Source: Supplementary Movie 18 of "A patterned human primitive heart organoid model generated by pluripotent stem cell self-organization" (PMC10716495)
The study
The authors grow three-dimensional heart organoids from human pluripotent stem cells, vary the culture medium from day 20 to day 30, and compare the resulting organoids. They also use the organoids to test ondansetron, an anti-nausea drug (5-HT3 receptor antagonist) given in pregnancy.

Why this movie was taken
It belongs to a set of four (Movies 17-20): untreated, 1, 10 and 100 µM ondansetron. This one is the lowest dose, 1 µM (the caption prints "1 µm"). It shows one live day 30 organoid, grown with the EMM2/1 medium strategy and probably made from the iPSC-L1 line, the paper's default. The caption and methods give exposure as day 9 to day 20; the main text says day 9 to day 30. Single panel, brightfield, 20X; no fluorescent marker, so grey levels reflect only how light passes through the sample. No scale bar, clock or frame interval is given; the file has 247 frames, about 228 of them distinct.

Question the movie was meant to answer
What do the movement, if any, and the overall shape of an organoid look like after exposure to this dose, for comparison with the untreated organoid and the other doses?

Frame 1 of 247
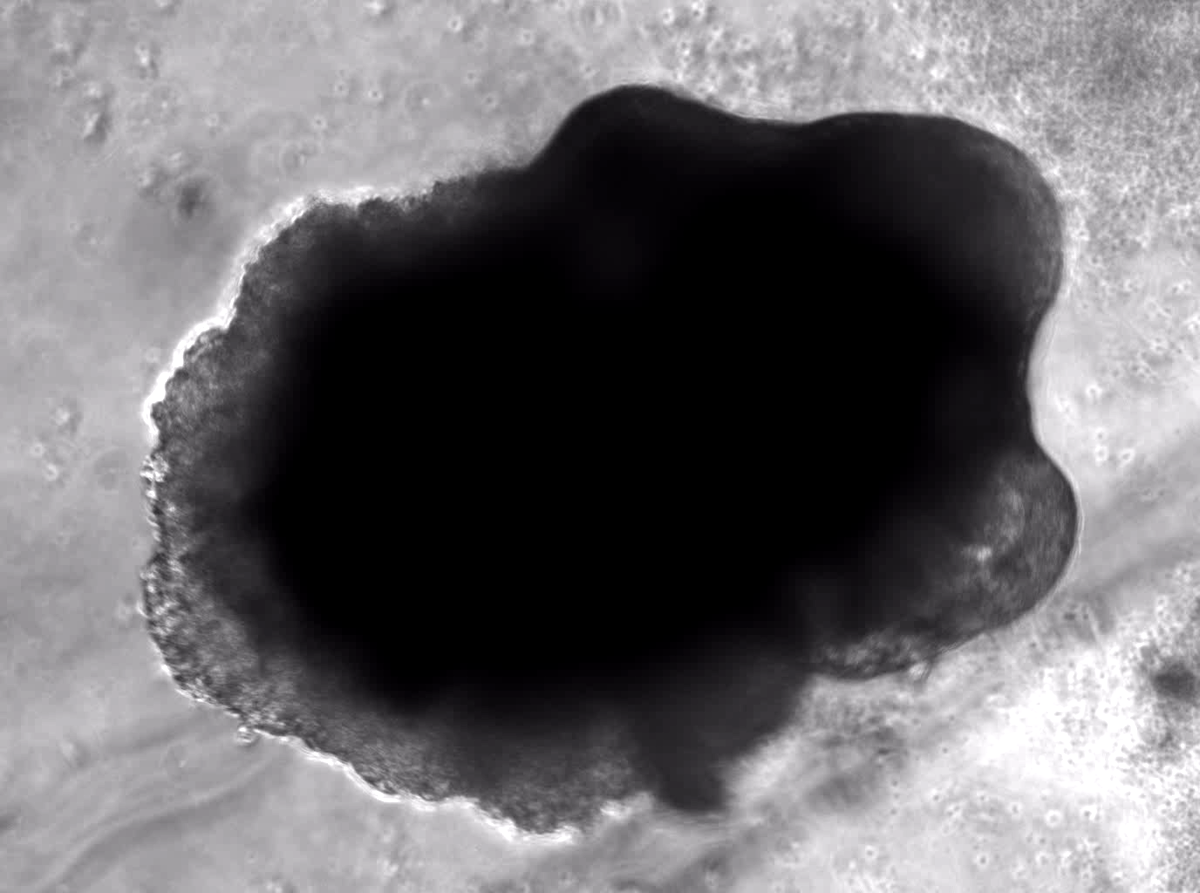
This day 30 heart organoid is a self-organised tissue from human pluripotent stem cells. In related organoids, cardiomyocytes make up the contractile mass, alongside epicardial, endocardial, endothelial and fibroblast-like cells. In such tissue, spontaneously depolarising cardiomyocytes start an action potential that spreads through gap junctions. Calcium entry then triggers release from the sarcoplasmic reticulum, and the sarcomeres shorten and pull the whole tissue before calcium is pumped back and it relaxes.

The movie asks whether that activity and the organoid's shape look normal after 1 µM ondansetron. Besides 5-HT3 receptors, the drug is known to block hERG potassium channels, which repolarise cardiomyocytes. If exposure ended at day 20, any difference would be a lasting developmental effect rather than an acute block.

The organoid is intact and compact, with a core too thick to pass light, so any chamber inside is hidden. Its surface has two characters: smooth, taut lobes on one side, probably covered by a continuous epithelium-like layer, and a ragged, granular rim opposite, where cells look more loosely packed or are perhaps being shed. One lobe is translucent, so its tissue is thinner or encloses fluid. A single frame cannot show whether the organoid is beating; the smooth lobes and the translucent one are where wall movement should be easiest to detect.

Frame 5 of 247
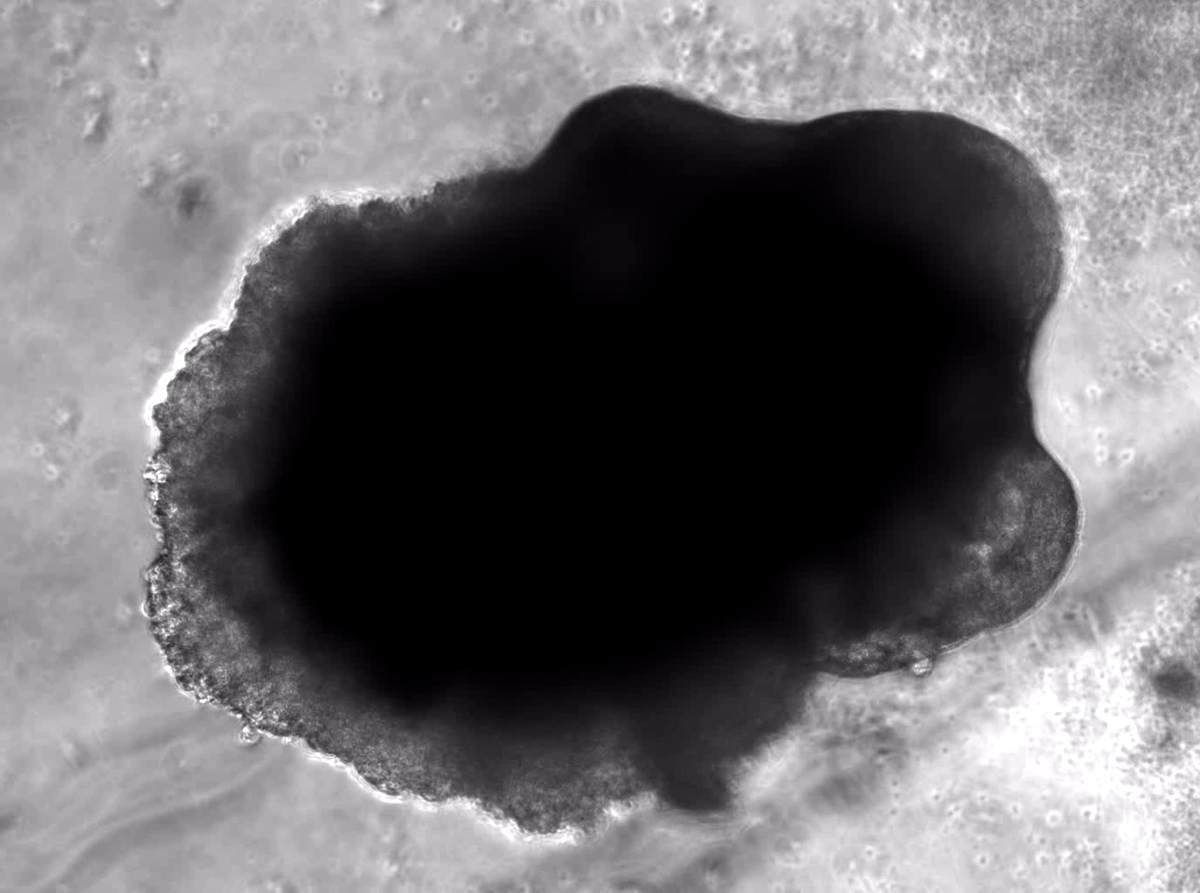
The organoid is mechanically active. Its wall makes a brief, small movement and then holds still, as expected if the interval catches part of one cardiomyocyte beat. The translucent lobe's lower border moves most: a cell or small cluster there is smeared at frame 1, swings outward to its farthest point at 2, and by 3 has returned past its starting point toward the core before staying put. The ragged rim also swings outward and then inward in the same frames while the surroundings stay in place, so the tissue itself is moving, not the dish.

This quick jerk followed by rest suits electrically coupled cells shortening and re-lengthening together; slow growth or cell migration would not reverse within a frame or two. The lobe may be pulled passively by muscle hidden in the core. The recording began mid-swing, with displacement still growing; whether that outward swing is contraction or relaxation is not settled yet, and a repeat of the movement is needed to establish beating and its rhythm.

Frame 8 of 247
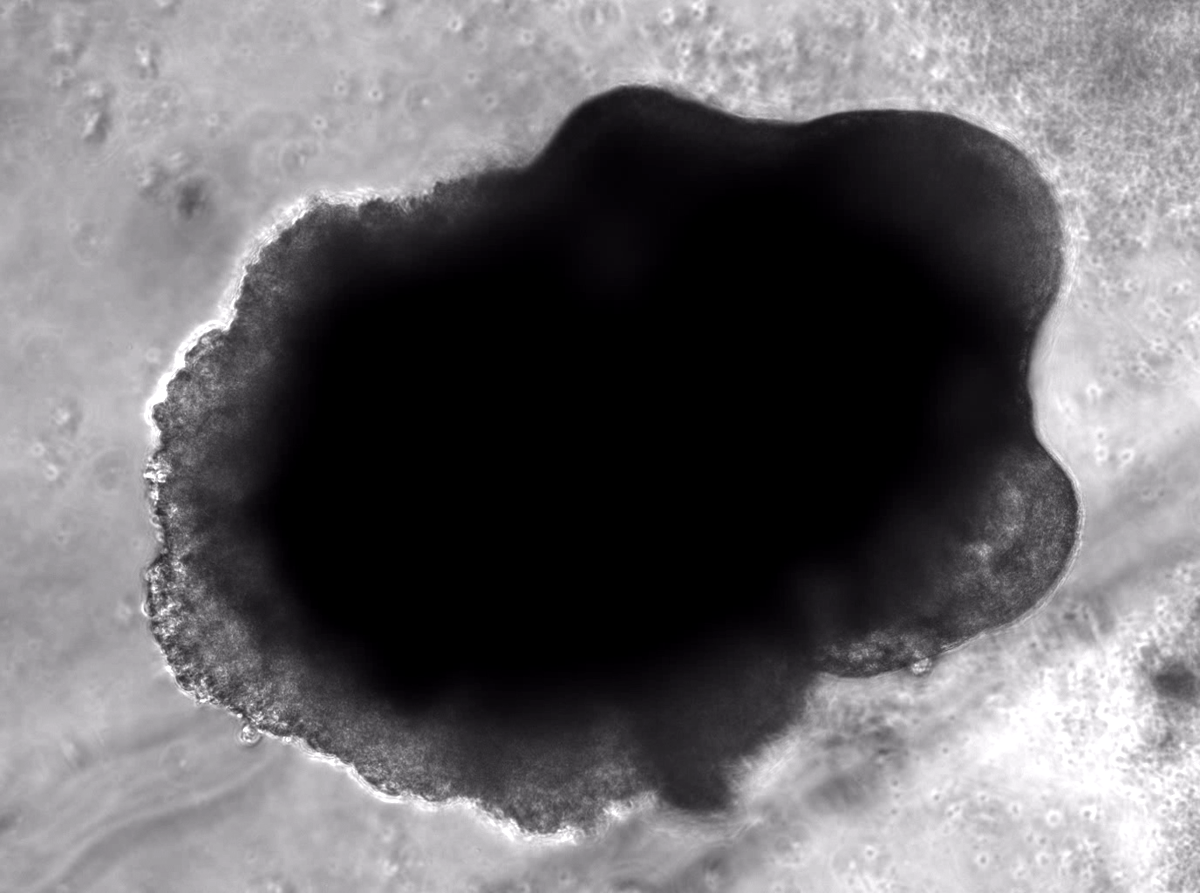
The organoid is at rest: the translucent lobe, the cell or small cluster on its lower border and the ragged rim all keep the positions they settled into after the jerk, with no visible creep.

This pause is most simply read as the diastolic interval between beats, when cytosolic calcium is low, cross-bridges are detached and the pacemaking cells are drifting back toward threshold. A held contraction would also look still, but it would have to end in a visible re-lengthening, so the next movement should tell the two apart. If this is diastole, the outward swing seen earlier belonged to the beat itself, and the lobe was probably pushed or tilted by muscle elsewhere rather than shortening on its own.

With no known frame interval, the pause cannot be converted into a rate, and it says nothing yet about an effect of ondansetron.

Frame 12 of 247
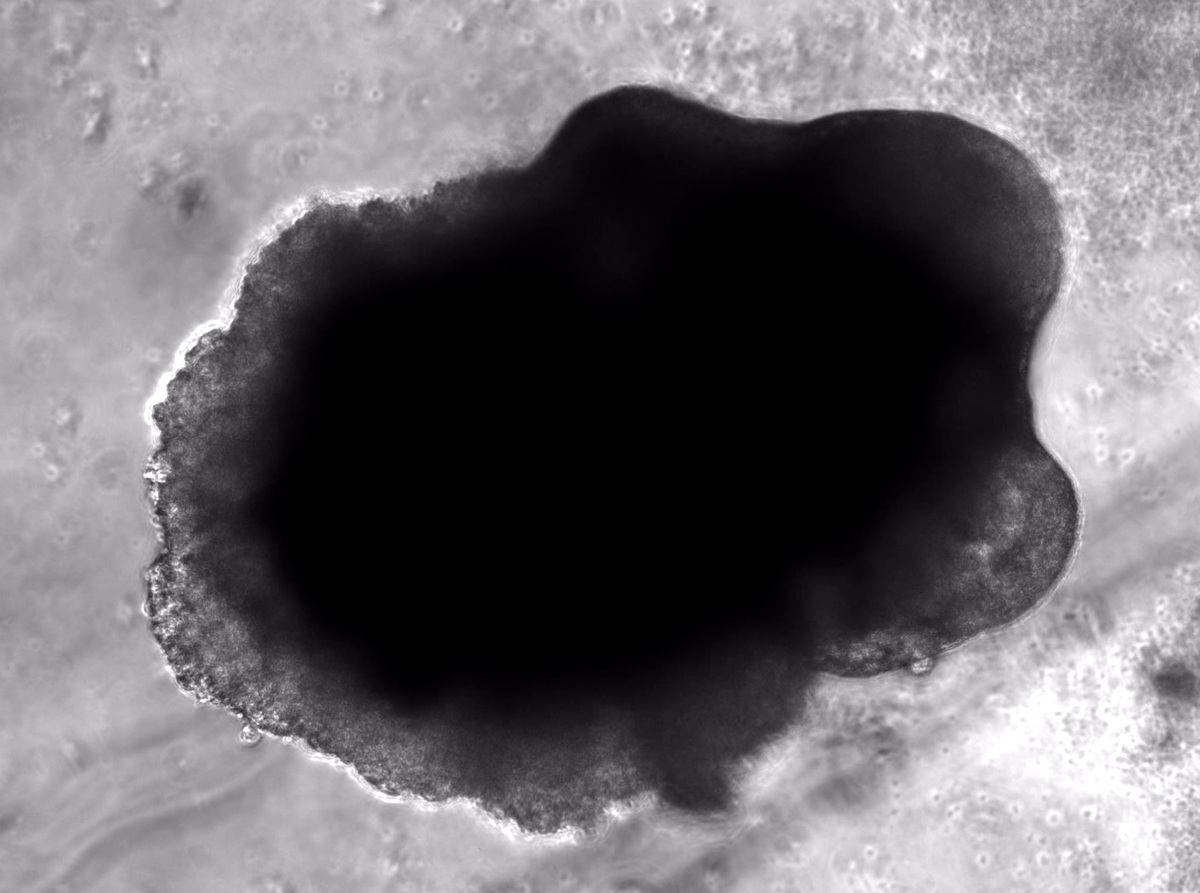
The organoid stays at rest. The translucent lobe, the cell or small cluster on its lower border, the smooth lobes and the ragged rim all hold position, with no twitch and no slow drift back.

The quiet phase now clearly outlasts the jerk that came before it, which makes diastole more likely than a held contraction: cardiomyocytes holding tension would be expected to let the wall re-lengthen as the sarcoplasmic reticulum takes calcium back up, and no such release has appeared. The stillness also suggests that no separate, faster-beating patch is tugging on the visible edges, though muscle deep in the opaque core could shorten weakly without moving them.

Probably the pacemaking cells are still depolarising slowly toward threshold. Only one movement has been seen, so a regular rhythm remains unproven, and a long pause cannot be attributed to ondansetron without the untreated organoid's timing.

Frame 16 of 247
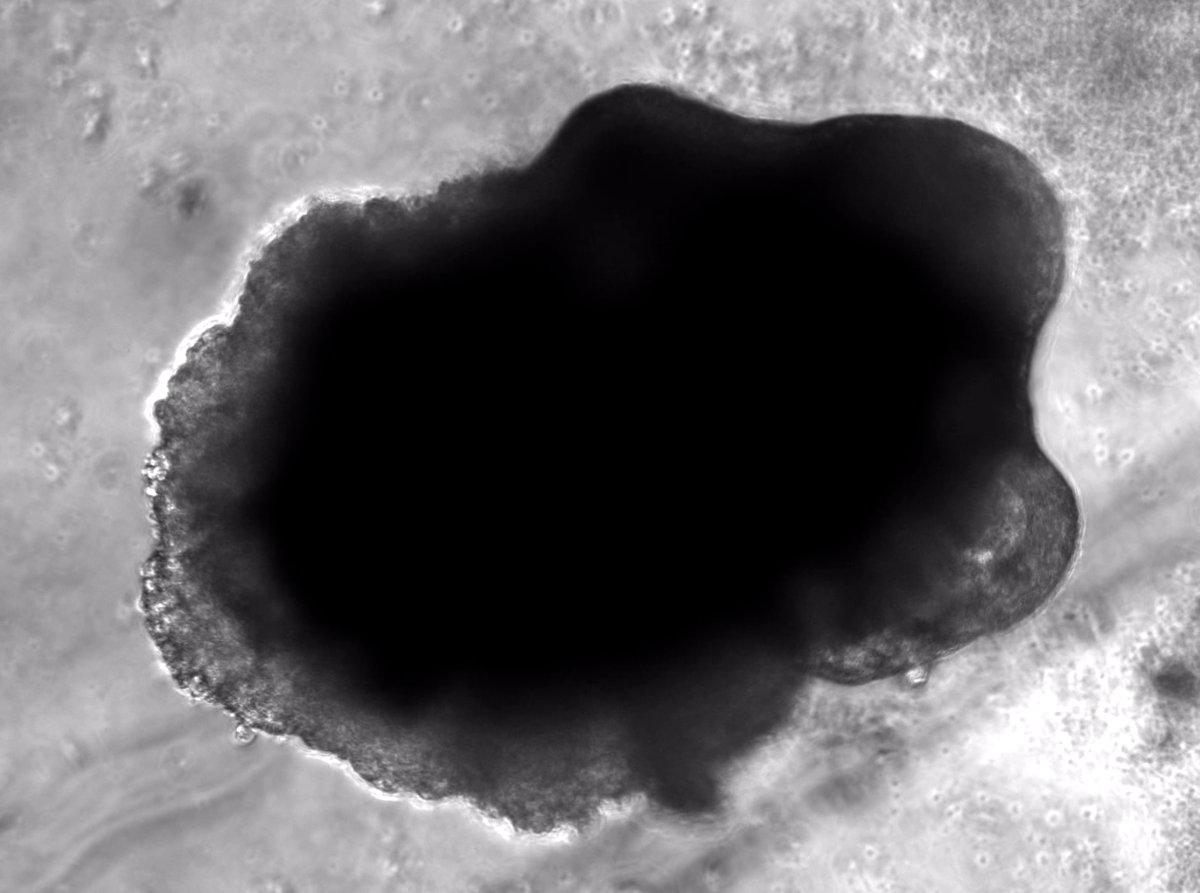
The organoid leaves its rest phase and begins a second movement, probably the next beat. After staying still to frame 14, the translucent lobe is smeared at 15. By 16 the cell or small cluster on its lower border sits farther out from the core, and the ragged rim has also shifted outward while the surroundings stay put.

This repeats the earlier outward swing, now starting from quiet tissue. It supports reading the pause as diastole: the pacemaking cells probably reached threshold, and coupled cardiomyocytes are now shortening together.

The visible border moves the same way round: the translucent lobe swings toward the dark projection, the projection toward the ragged rim, and the rim toward the smooth lobes, so the upper border of the smooth lobe above the translucent one dips inward. The organoid therefore mostly turns, by about 0.7 degrees, with smaller local deformation added. Shortening muscle in the core may twist the tissue, or may pull against uneven contact with the dish and turn it as one body; the opaque core hides which.

A prompt return inward would confirm a beat; staying outward would instead favour release of a held contraction. Two onsets do not yet establish a regular rhythm.

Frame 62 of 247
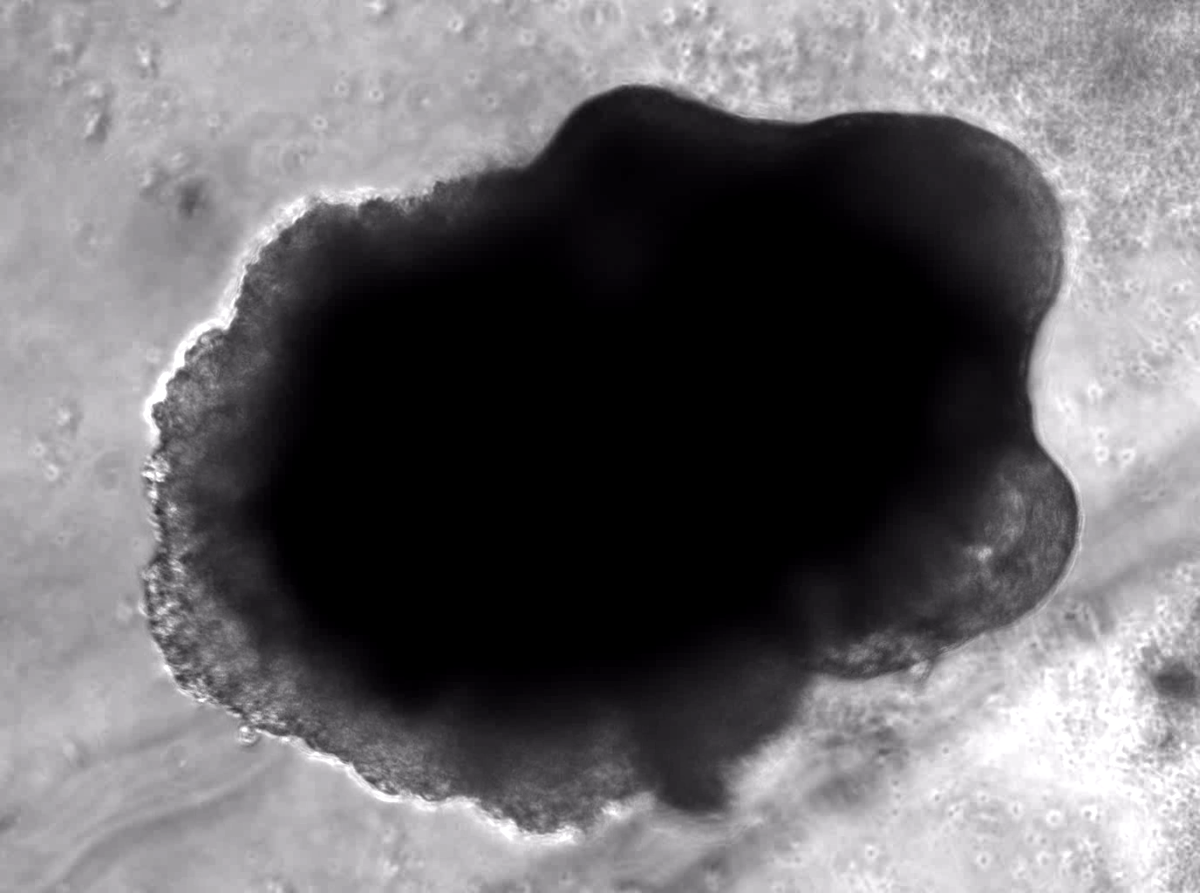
The organoid is beating: it completes the contraction seen at frame 16, fires two more and starts a fourth. The cell or small cluster on the translucent lobe's lower border is back near rest by 18, swings outward again from 31, is farthest out at 32 and back by 35. It repeats this at 47 to 49, holds still through 61, then smears outward at 62.

Those prompt returns meet the test set earlier and argue against release of a held contraction. Cardiomyocytes probably shorten together for only a few frames, then relax as calcium is pumped back into the sarcoplasmic reticulum; most of the cycle is diastole.

Onsets at 15, 31, 47 and 62 are 15 to 16 frames apart, so one dominant pacemaker is probably driving a fairly regular rhythm. Each swing is about 1% of the organoid's long axis and ends at the same resting position, showing elastic recoil without visible remodelling.

Contraction therefore persists after 1 µM ondansetron, but effects on rate, strength or repolarisation need the untreated organoid and a known frame interval.

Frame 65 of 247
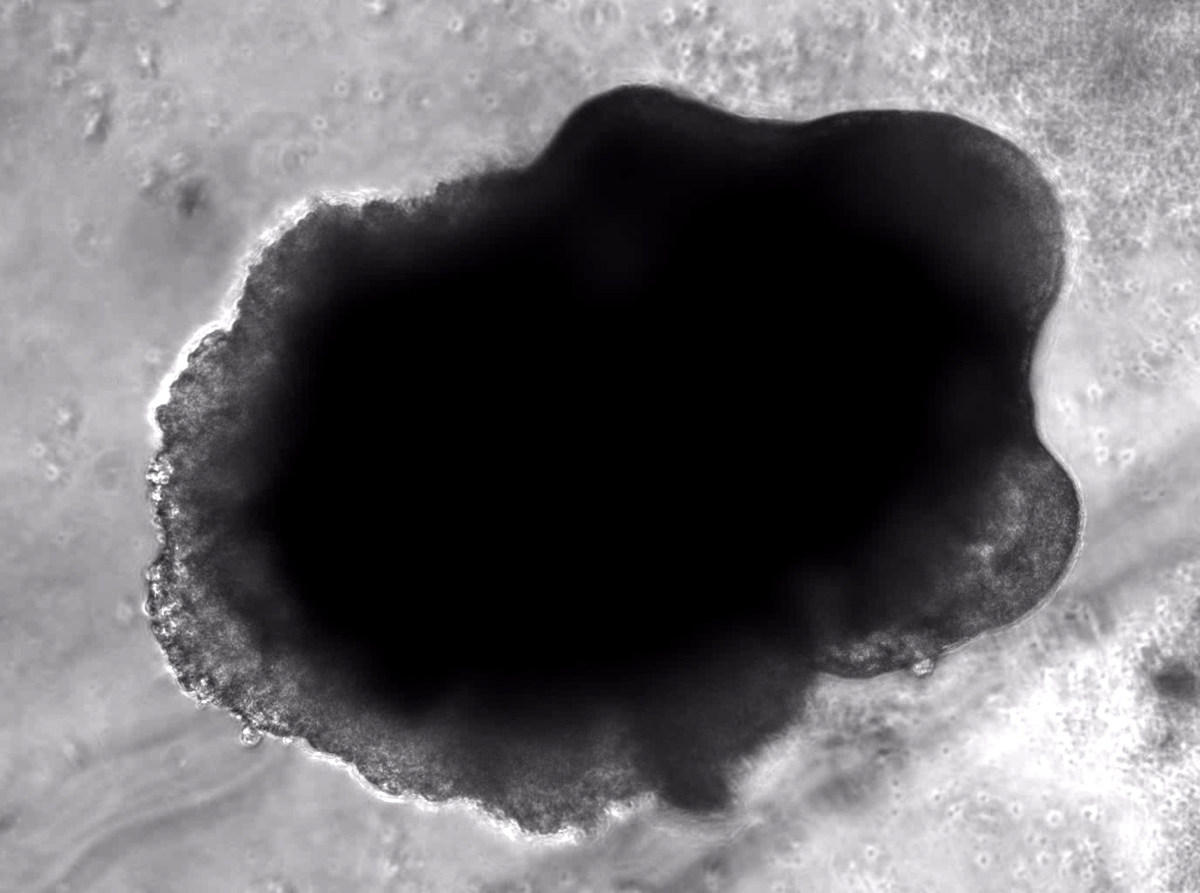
The organoid completes this beat: it reaches peak contraction and relaxes at once. The cell or small cluster on the translucent lobe's lower border, blurred in mid-swing at frame 62, is sharp and farthest from the core at 63, is already about a quarter of the way back at 64, and has swung back near rest at 65.

The peak therefore lasts no more than about a frame. The quick return fits calcium re-uptake, cross-bridge detachment and recoil, although brightfield shows only the mechanical result.

The sides do not relax together. By 65 the ragged rim has drawn inward slightly past rest and the top of the smooth lobe has risen fully, but the translucent lobe's outer edge, which bulges slightly outward with the beat, is still outward at 64 and only about half recovered at 65. The turning motion unwinds quickly while the lobe's bulge subsides more slowly, either because that region's muscle relaxes later or because its softer tissue recoils more slowly. Much of the displacement is turning of the whole organoid, so edge movement is a poor measure of contractile force.

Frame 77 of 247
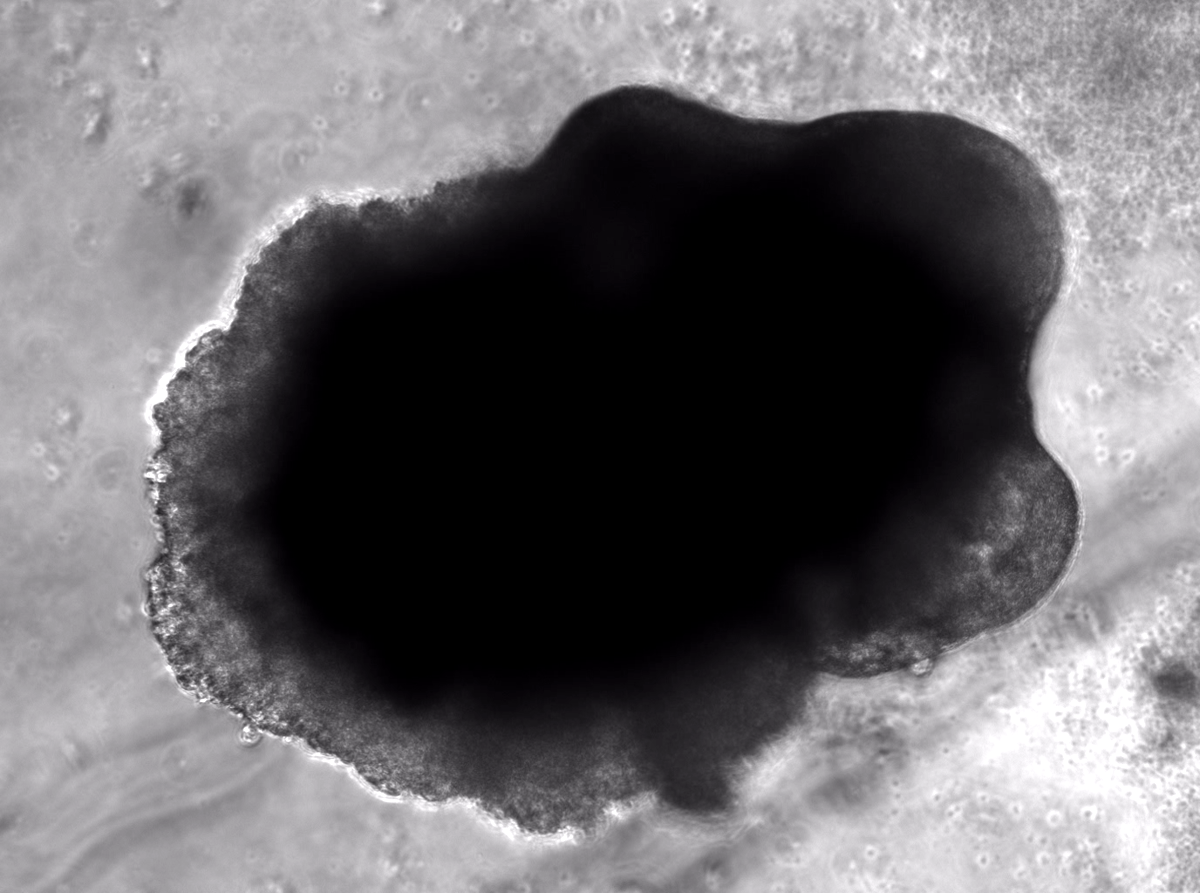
The organoid finishes relaxing and then stays in diastole. Just after frame 65 the ragged rim, which had recoiled slightly past rest, eases back outward by 66 to 67, while the translucent lobe's outer edge continues inward in ever smaller steps and is at rest by about 70. After that both hold through 76, as does the cell or small cluster on the lobe's lower border. The two shifts differ in kind: the rim's is a small rebound, as an elastic body moving in viscous medium would make, whereas the lobe's edge is only completing its return. Tissue there either relaxes later or recoils more slowly. A weak second contraction is unlikely, because nothing twitches afterward.

With the last beat starting near frame 62 and a cycle of about 15 frames, the next is due about now. At 77 the lower border and the ragged rim show the first trace of an outward shift, well under a tenth of a full beat, so the pacemaking cells have probably just reached threshold. The absence of extra movements gives no hint of after-contractions, the kind that delayed repolarisation can provoke.

